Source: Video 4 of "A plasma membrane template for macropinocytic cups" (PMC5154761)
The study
The authors film living Dictyostelium amoebae with fluorescent reporters, mainly by lattice light sheet and spinning disk microscopy, to ask how cells organise actin and its regulators during macropinocytosis, the uptake of liquid into large vesicles.

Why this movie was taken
It is part of the basic description of large F-actin structures in growing cells. It shows a detail of a vegetative cell of the axenic strain Ax2, which lacks the RasGAP NF1; no drug treatment is stated. Left half, green: active Ras reporter (Raf1-RBD). Right half, red: F-actin reporter (LimEΔcoil). Each half shows the same region from three perpendicular angles: top view above, front view below left, side view below right. The black block at upper right of each half is empty. In the first frame a yellow line under the front and side views marks the coverslip. Images are maximum intensity projections of deconvolved lattice light sheet stacks. The printed clock (min:sec) runs from 00:00 to 04:07 over 100 frames, about 2.5 s apart. No scale bar is visible.

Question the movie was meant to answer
Where on the cell do F-actin structures arise, how do they change, and how is active Ras distributed relative to F-actin?

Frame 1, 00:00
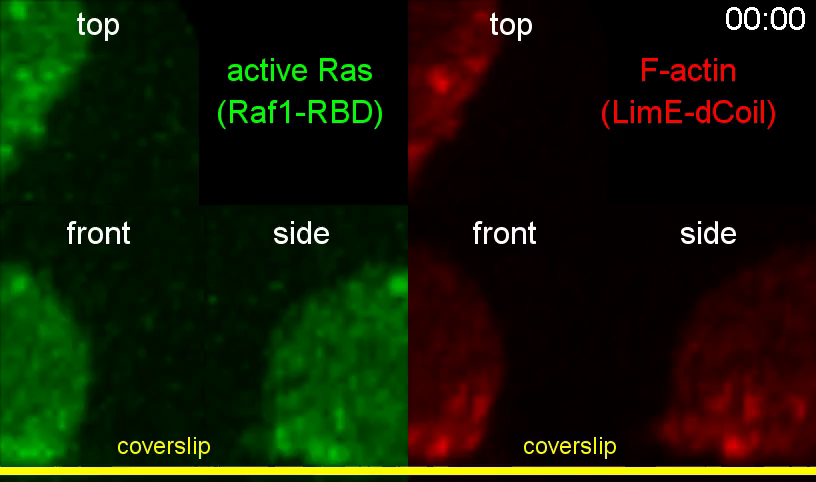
This is the margin of a *Dictyostelium* amoeba in its feeding state. Such cells drink medium by macropinocytosis: the actin cortex pushes up a ruffle or cup whose rim closes over a droplet. In work on these cells, cups form around membrane patches rich in active Ras and PIP3, with Arp2/3-driven polymerisation raising the walls. Ax2 lacks NF1, a GAP that switches Ras off, so its patches and cups grow unusually large, which lets it live on liquid medium. Raf1-RBD is a soluble probe that moves to membrane wherever Ras is GTP-loaded, while LimEΔcoil binds actin filaments. Together they can show whether F-actin structures start at the substrate or on the free surface, and whether active Ras matches them.

At this moment the cell has no cup or large protrusion in view, and its free flank rises as a smooth dome. F-actin is concentrated in small foci low in the cell near the coverslip, probably adhesion-related or endocytic actin, with only a faint cortex above. Raf1-RBD is mostly spread through the cell body, as expected for unbound reporter. A few brighter spots, including one near the upper surface, could be local Ras activity, but the projection cannot place them firmly on the membrane.

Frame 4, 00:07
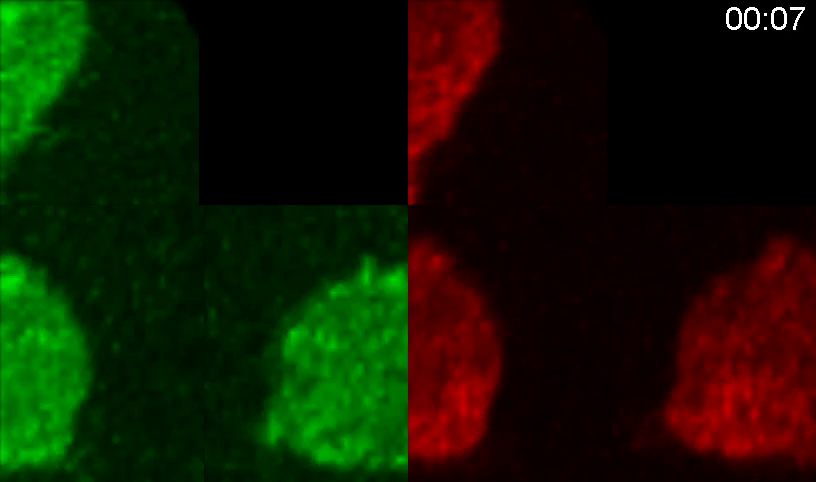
The cell is starting to polymerise actin on its free upper surface, away from the coverslip. Over about 5 s, LimEΔcoil gathers into a small focus at the top of the dome, and the smooth outline there rises into a short peak. This is probably a small ruffle or spike pushed out by new filaments, too small to call a cup.

Raf1-RBD shows a short projection at nearly the same place, with brighter spots along the nearby surface. This may be a young patch of active Ras, but the projection stands out only in the latest frame and the earlier upper spot faded before brightening again, so Ras cannot yet be said to lead actin.

Near the substrate, the strongest F-actin focus has lost its prominence, as expected if these structures turn over within seconds, although many weaker ones remain. Both reporters look brighter throughout the cell, but the background rises too, so this is probably display scaling rather than a cell-wide surge.

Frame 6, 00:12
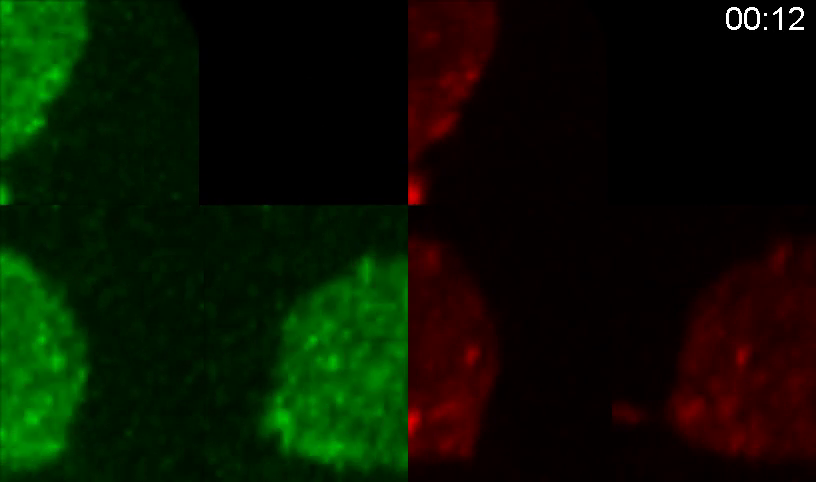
The cell keeps its actin patches short-lived and has not built a cup. The upper focus sharpened by 00:10 and weakened by 00:12 without widening, so it fits a small spike or brief endocytic actin burst better than a growing ruffle. Raf1-RBD shows a small spike at the same place, clearest side-on at 00:10 and still there at 00:12, so this burst probably does carry some active Ras. By then F-actin has also gathered in a compact focus midway up the free flank, and in small patches along the margin seen from above. Raf1-RBD has bright spots along that margin too, but they are barely above the cytoplasmic probe, so a matching Ras patch there is only possible.

The strongest F-actin now lies beyond the flank, low but apparently above the coverslip, in a structure that has brightened steadily over these 5 s where the view is cut off. Raf1-RBD also appears there from above. It is probably the tip of a protrusion or thin process, from this cell or a neighbour. The dimmer cell body probably reflects rescaling to this bright structure, not actin loss.

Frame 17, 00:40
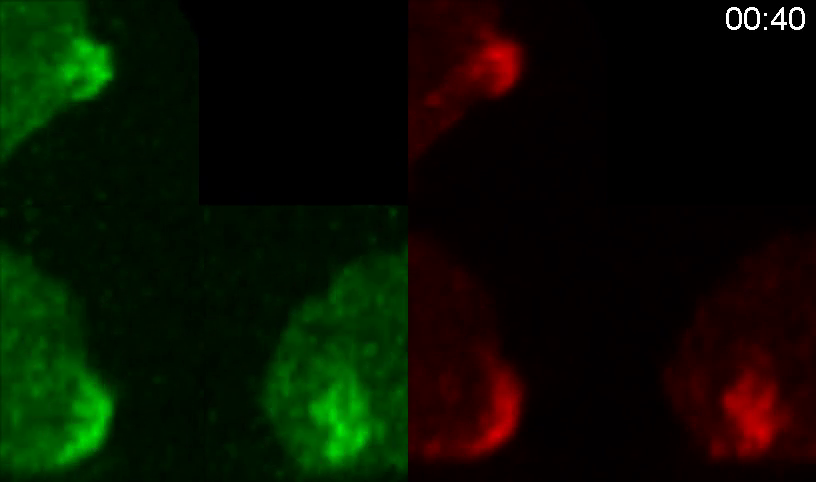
The cell has raised two F-actin patches in turn low on its flank, and the second is now pushing out a large, rounded protrusion. The first spread across the lower flank near the coverslip from 00:15, peaked at 00:17 to 00:20 and had nearly gone by 00:27. Raf1-RBD marked the same patch, rising to about twice its level in the upper cell body, the first broad match of active Ras with F-actin here. The cell corner beside it narrowed to a point, then rounded off, so this domain collapsed within about 10 s without making a protrusion. From 00:30, LimEΔcoil gathered just farther along the margin, and the membrane there bulged steadily outward over about 10 s. F-actin now forms a thick crescent along its front, from near the coverslip to partway up the flank, as expected if branched polymerisation is driving it. It could be a new site or an offshoot of the first patch.

Raf1-RBD is clearly enriched in the protrusion too. Both reporters rise together, so neither visibly leads. Without a clear rim around a hollow, this could be a pseudopod or an early ruffle.

The outlying F-actin structure faded instead of advancing into view. At 00:20 it lay in line with the pointed corner, so it was more likely a thin process of this cell than an advancing front.

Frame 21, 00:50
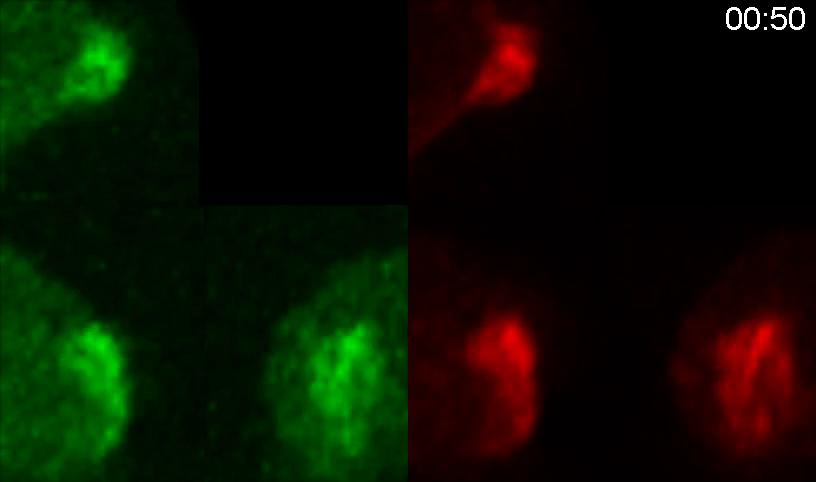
The cell is shifting its actin assembly up the protrusion, away from the coverslip, while the front keeps advancing slowly. At 00:42 a new LimEΔcoil focus appeared just above the old crescent. It joined the crescent by 00:45 and then thickened, so F-actin is now densest on the protrusion's upper shoulder and reaches back toward the cell body. Near the substrate the crescent thinned over the same 10 s. This is probably new filaments growing at the upper edge while older ones at the base disassemble, rather than one intact network sliding upward.

Raf1-RBD makes the same upward shift, and its new upper spot appears in the same frame as the actin focus. The two remain coupled, with no visible lead at this frame rate.

From above, Raf1-RBD surrounds a slightly dimmer centre, and the F-actin, seen side-on, is streaked. These could be folds or the start of a hollow, making a ruffle more likely than before, but no open cup is resolved yet.

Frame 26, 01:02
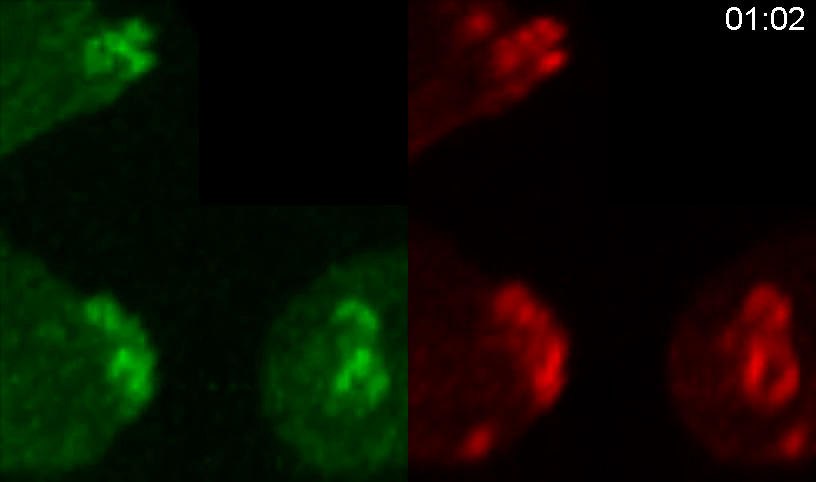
The cell is reshaping the protrusion's front into raised walls around at least one hollow, so it now looks like a ruffle or small forming cup rather than a plain pseudopod. Viewed end-on, the streaked F-actin has opened since about 00:52 into a loop around a dark gap, clearest at 01:02, with a second arch above it. From above, the tip is notched from 01:00, as expected if separate walls are growing forward. The front kept advancing throughout, and this F-actin stays clear of the coverslip, so the walls are building on the free surface.

Raf1-RBD follows much the same pattern, with an upper arch and a forked patch flanking the gap. Active Ras is probably marking the membrane where the walls grow, though projection cannot separate a cup's lining from its rim. No closure is visible.

Near the coverslip, a separate F-actin focus appeared at 00:57 and was strong by 01:00. Raf1-RBD has a small matching spot there at 00:57 and 01:00 that is fading by 01:02 while F-actin remains. It may be adhesion-related or endocytic actin with brief, local active Ras, far weaker than in the ruffle.

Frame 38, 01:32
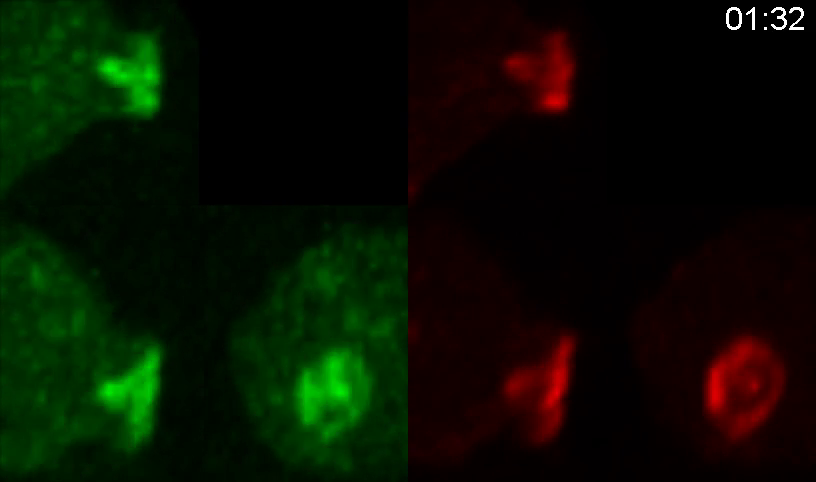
The cell has turned the ruffle into a single open cup, the first clear macropinocytic cup here. The hollow narrowed to a slit around 01:07 to 01:12 while the upper arch was lost, then reopened by 01:17 as an F-actin ring seen end-on, which has since widened slowly. The front drew back between 01:12 and 01:27, giving up about a fifth of the distance gained since 00:30, and flared sideways into a funnel above a narrowed neck. Growth has probably shifted from pushing forward to extending the walls outward. In the last step, by 01:32, the cell body behind swings abruptly forward and sideways and the cup drops toward the coverslip, so its renewed advance reflects body movement at least in part.

LimEΔcoil is strongest around the rim, with a weaker stem running back into the cell and a spot within the ring, probably actin at the cup's base. Raf1-RBD marks the same funnel but is brightest toward the ring's middle, which fits an active Ras patch lining the cup with F-actin concentrated at its edge. The mouth is still open.

The focus near the coverslip had faded by 01:07, so it was transient and separate from the cup.

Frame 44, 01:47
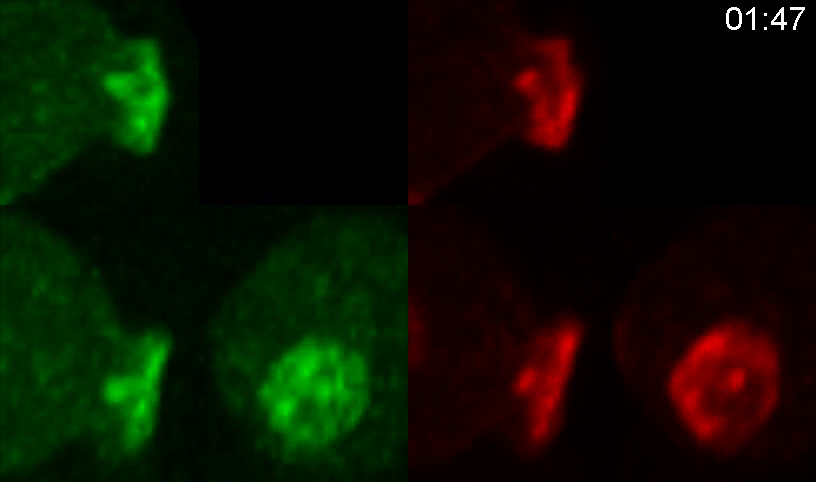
The cell is widening its cup without closing it. The F-actin ring seen end-on grows steadily, becoming roughly 40% broader parallel to the coverslip and about 15% taller, while the cup gains little depth. Actin assembly is therefore probably still pushing the rim outward, enlarging the mouth and the volume it could capture. Until about 01:40 the cell body behind keeps rising and bulging forward and sideways, so the front's small advance over those seconds is probably carried largely by the body. F-actin is uneven around the rim, stronger on one side from about 01:37 to 01:42, then spreads in patches inward from it by 01:47.

Raf1-RBD expands in step, from irregular patches to a broad, mottled disc spanning the ring. This strengthens the reading that an active Ras domain lines the cup and grows with it, with F-actin enriched at its border.

At the base, the LimEΔcoil stem condenses by 01:40 into a compact focus that persists, while Raf1-RBD keeps its extension there. This may be actin supporting the cup's floor, or a fold left from the earlier ruffle.

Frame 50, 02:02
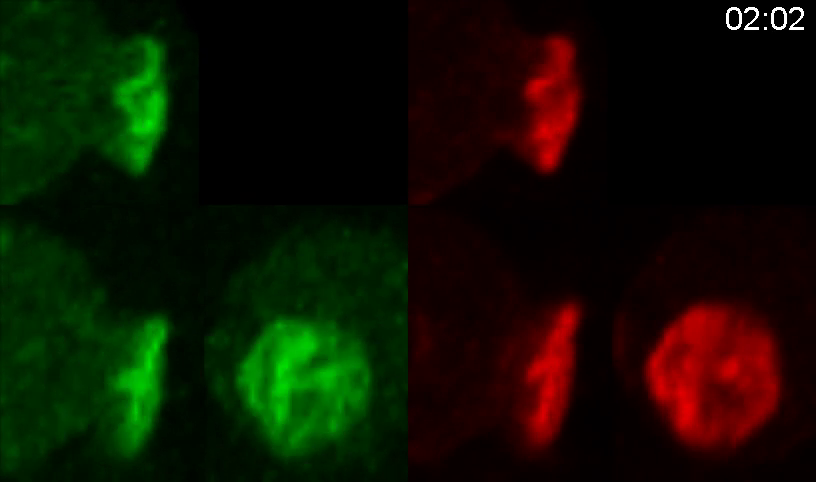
The cell is still enlarging its cup, on two sides, and is making it shallower rather than sealing it. End-on, the F-actin structure becomes about 25% broader and about as much taller by 02:02. Nearly all of this comes from one lateral wall extending sideways and from the edge farthest from the coverslip rising by a similar amount, while the opposite wall, the edge near the coverslip and the front barely move. Actin assembly is therefore probably strongest along that lateral and upper part of the rim.

The Raf1-RBD disc expands by a similar amount, so the active Ras domain still grows with the cup. From about 01:50 both reporters show a ridge across the disc, probably a fold in the wall or floor. LimEΔcoil also spreads into much of the interior, making the rim less distinct, though a dimmer hollow remains.

The basal actin focus draws toward the front, nearly merging with the cup by 02:02, and the Raf1-RBD extension there shortens. This favours a floor being pulled or pushed outward, but a collapsing fold remains possible.

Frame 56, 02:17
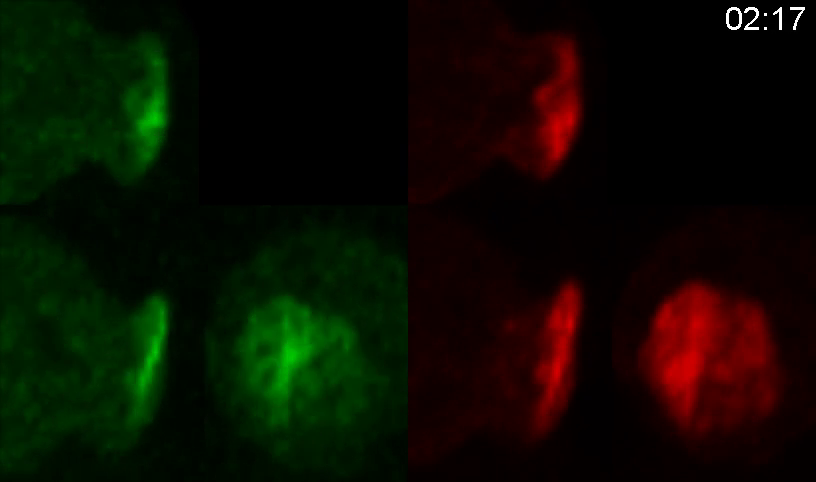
The cell has stopped enlarging its cup and is flattening it, while the active Ras domain begins to fade. F-actin seen end-on keeps about the same span but shifts slightly away from the coverslip, and the front no longer advances. In profile the cup thins into a shallow, tilted sheet. The inward spur at its base shrinks, and the neck behind it fills out with cytoplasm, strengthening the view that the floor is moving outward.

Raf1-RBD loses contrast with the cytoplasm, gradually and unevenly, most clearly by 02:17. Its outer disc is then faint, and the signal is strongest along the central ridge. LimEΔcoil also becomes patchier at the edge but still spans most of the disc, the first clear sign of the two diverging. Ras is probably being switched off across much of the patch while the remaining actin disassembles more slowly.

The ridge persists in both reporters, so it is probably a real fold. No sealed vesicle is visible; the cup may be failing, but later closure remains possible.

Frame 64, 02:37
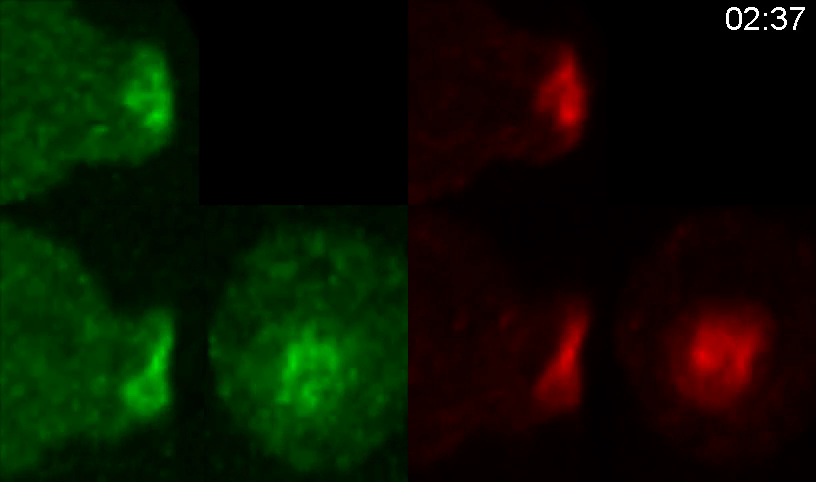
The cell is dismantling its broad cup, drawing the remaining active Ras and F-actin into a smaller domain at the protrusion's tip. Seen end-on, F-actin shrinks from the edges to about two-thirds of its former width and height, fastest after 02:30. It now follows the earlier loss of Raf1-RBD from the outer disc, supporting the view that Ras shuts off there first and actin disassembles later. The neck smooths into a blunt stub without the tip pulling back, so the flared rim is probably being absorbed into the protrusion; inward contraction could contribute.

The side nearer the coverslip behaves differently. From 02:25 it thickens into a rounded lobe, and by 02:37 Raf1-RBD outlines a dimmer centre there in profile, with a small ring end-on. This could be a fold curling around a little fluid, leaving room for a small macropinosome, but projected folds could look the same. No separated vesicle is visible. The central ridge has merged into this compact patch.

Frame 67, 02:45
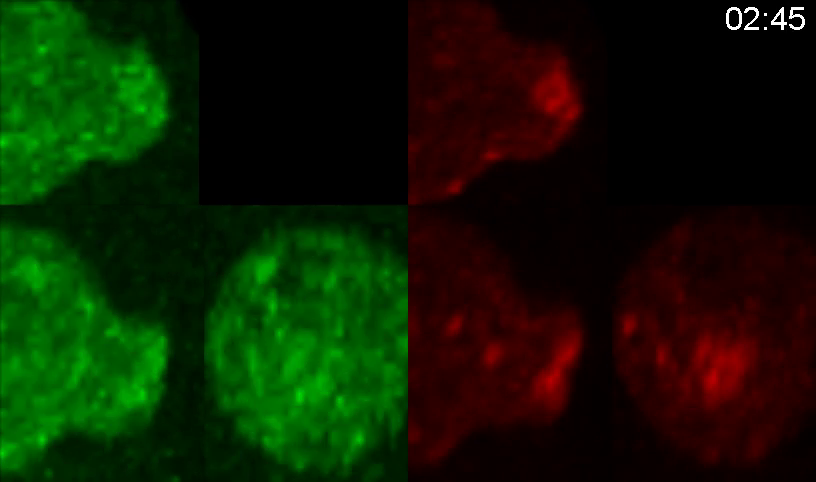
The cell is finishing the shutdown of its cup, probably without having captured a large volume of fluid. Raf1-RBD loses its contrast first: its patch at the protrusion's tip is clear at 02:40, but by 02:45 it barely stands out from the cytoplasmic probe. LimEΔcoil still marks a shrinking, oblique band there, so actin again outlasts detectable active Ras. This fits filaments disassembling once the Ras signal that supported their renewal is lost. The tip stays blunt and hardly retracts, and the raised brightness elsewhere is probably display rescaling.

The small Raf1-RBD outline near the coverslip breaks up by 02:42, leaving no distinct dark vesicle. This makes the earlier fold more likely than a macropinosome, though a tiny one could be missed.

Meanwhile, small F-actin foci appear on the cell's lateral flank, one by 02:42 and another by 02:45, both well above the coverslip. Neither has a clear Raf1-RBD match, so they are probably endocytic actin or tiny cortical spikes rather than new cups.

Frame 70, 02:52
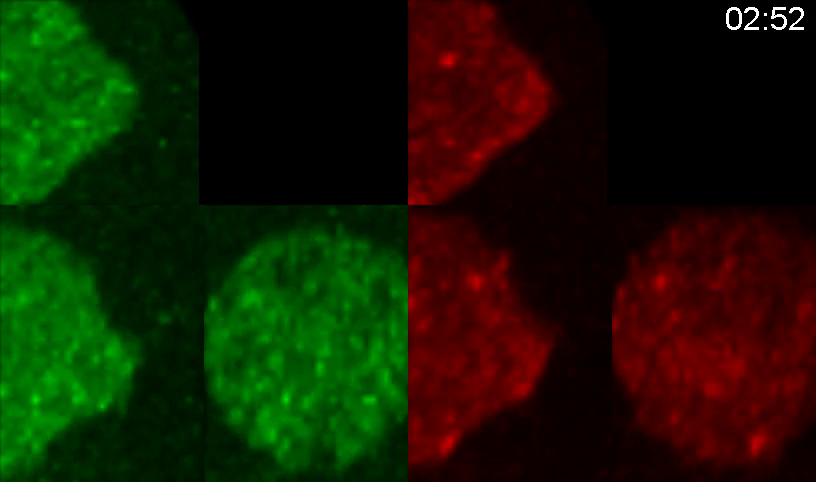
The cell is now pulling back the protrusion that carried the cup. The tip barely moves until 02:47, then withdraws quickly, and by 02:52 the blunt stub has become a short cone merging into the flank. LimEΔcoil changes first: its band at the tip spreads and breaks up by 02:47 and is only slightly above the cell body by 02:50. The protrusion thus retracts as its actin support is lost, probably because cortical tension, perhaps with myosin II contraction, is no longer opposed by polymerisation.

Raf1-RBD no longer marks a distinct patch at the tip, and no fluid-filled vesicle appears behind it, strengthening the case for an abortive cup.

The two lateral F-actin foci have gone by 02:50, within about 10 s of appearing. Others form higher on the flank, strongest at 02:50, and near the coverslip. Without a convincing new Raf1-RBD match, these are probably endocytic actin bursts, with adhesion also possible for the lower one.

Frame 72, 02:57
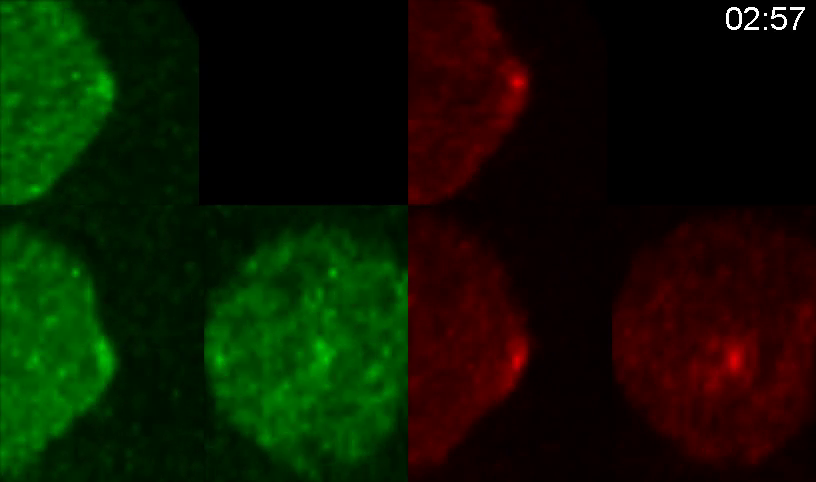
The cell keeps withdrawing the failed cup's protrusion while F-actin gathers again at its tip. The tip pulls back in both steps, and by 02:57 the cone is only a low, blunt bump on the flank. LimEΔcoil first brightens diffusely across the tip at 02:55, then condenses by 02:57 into a compact focus at the membrane, well above the coverslip. The dimmer cell body is probably display rescaling to this focus.

Raf1-RBD also shows a modest patch at the tip by 02:57, after no clear one at 02:55, so actin appears to gather slightly before detectable active Ras. This could be a new Ras and actin site starting where the old cup stood. Alternatively, leftover cortex and membrane may be bunching up as the tip contracts, which could concentrate both reporters. Whether the tip advances again should help tell these apart.

The high flank focus and the one near the coverslip have both gone by 02:55, which supports brief, local actin bursts.

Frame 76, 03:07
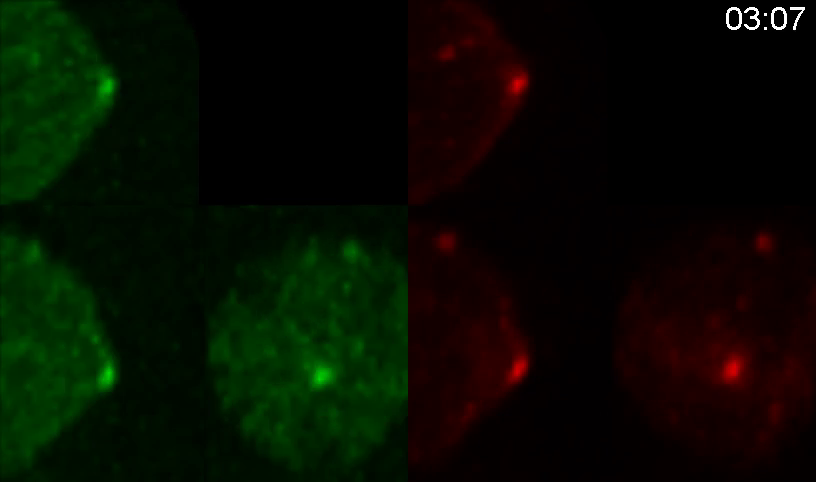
The cell has ended the retraction and is firing a new, compact burst of actin where the old cup stood. The 02:57 focus did not build into a protrusion: by 03:00 LimEΔcoil had spread into a diffuse patch, and the modest Raf1-RBD patch was gone. The bump then blended into the flank, with F-actin broad and uneven until 03:05. At 03:07 both reporters condense sharply into one spot at the tip, slightly nearer the coverslip than before, and the membrane there is subtly pointed.

Because the tip is no longer pulling back, simple bunching of leftover cortex is less likely. Ras activation and actin assembly have probably restarted together, with neither clearly leading, but the tip has not yet advanced, so a new ruffle is only possible.

Another F-actin focus appears high on the flank at 03:05 and persists at 03:07. Raf1-RBD has only a weak spot nearby, so a small endocytic actin burst remains the likelier reading.

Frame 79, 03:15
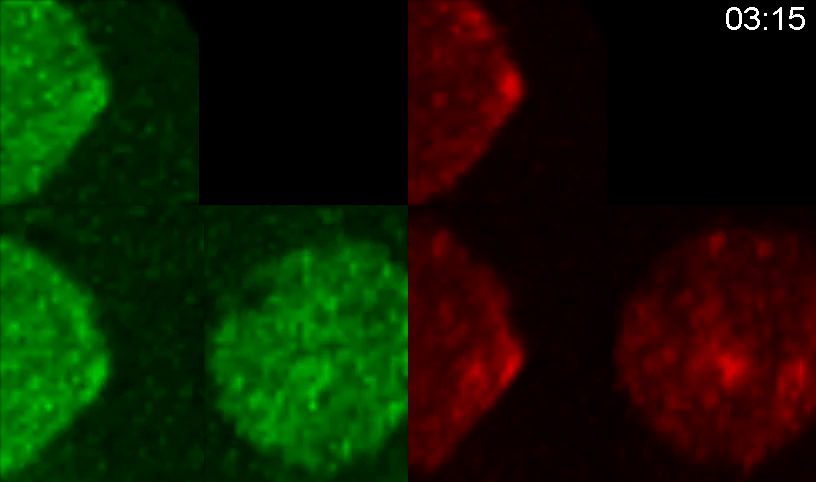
The cell has let its new Ras and actin burst die out without building a ruffle. Raf1-RBD stays strong and spreads slightly sideways at 03:10, then weakens by 03:12 and is barely distinguishable from the cytoplasmic probe by 03:15. LimEΔcoil is still concentrated at the same tip, but more diffusely, so F-actin again outlasts detectable active Ras. The tip never advances and becomes slightly blunter. This Ras patch probably failed to expand or sustain itself and was switched off within about 8 s, before polymerisation could push the membrane out. The restart suggested at 03:07 was therefore only a brief flicker. The brighter cell body is probably display rescaling as the strong spots fade.

The high flank focus had weakened by 03:10, again fitting a short-lived actin burst. By 03:15 a looser, streaky F-actin patch stands out on the lateral flank, roughly level with the tip and without a clear Raf1-RBD match. It may be cortical actin made more visible by the rescaling, or a new assembly site.

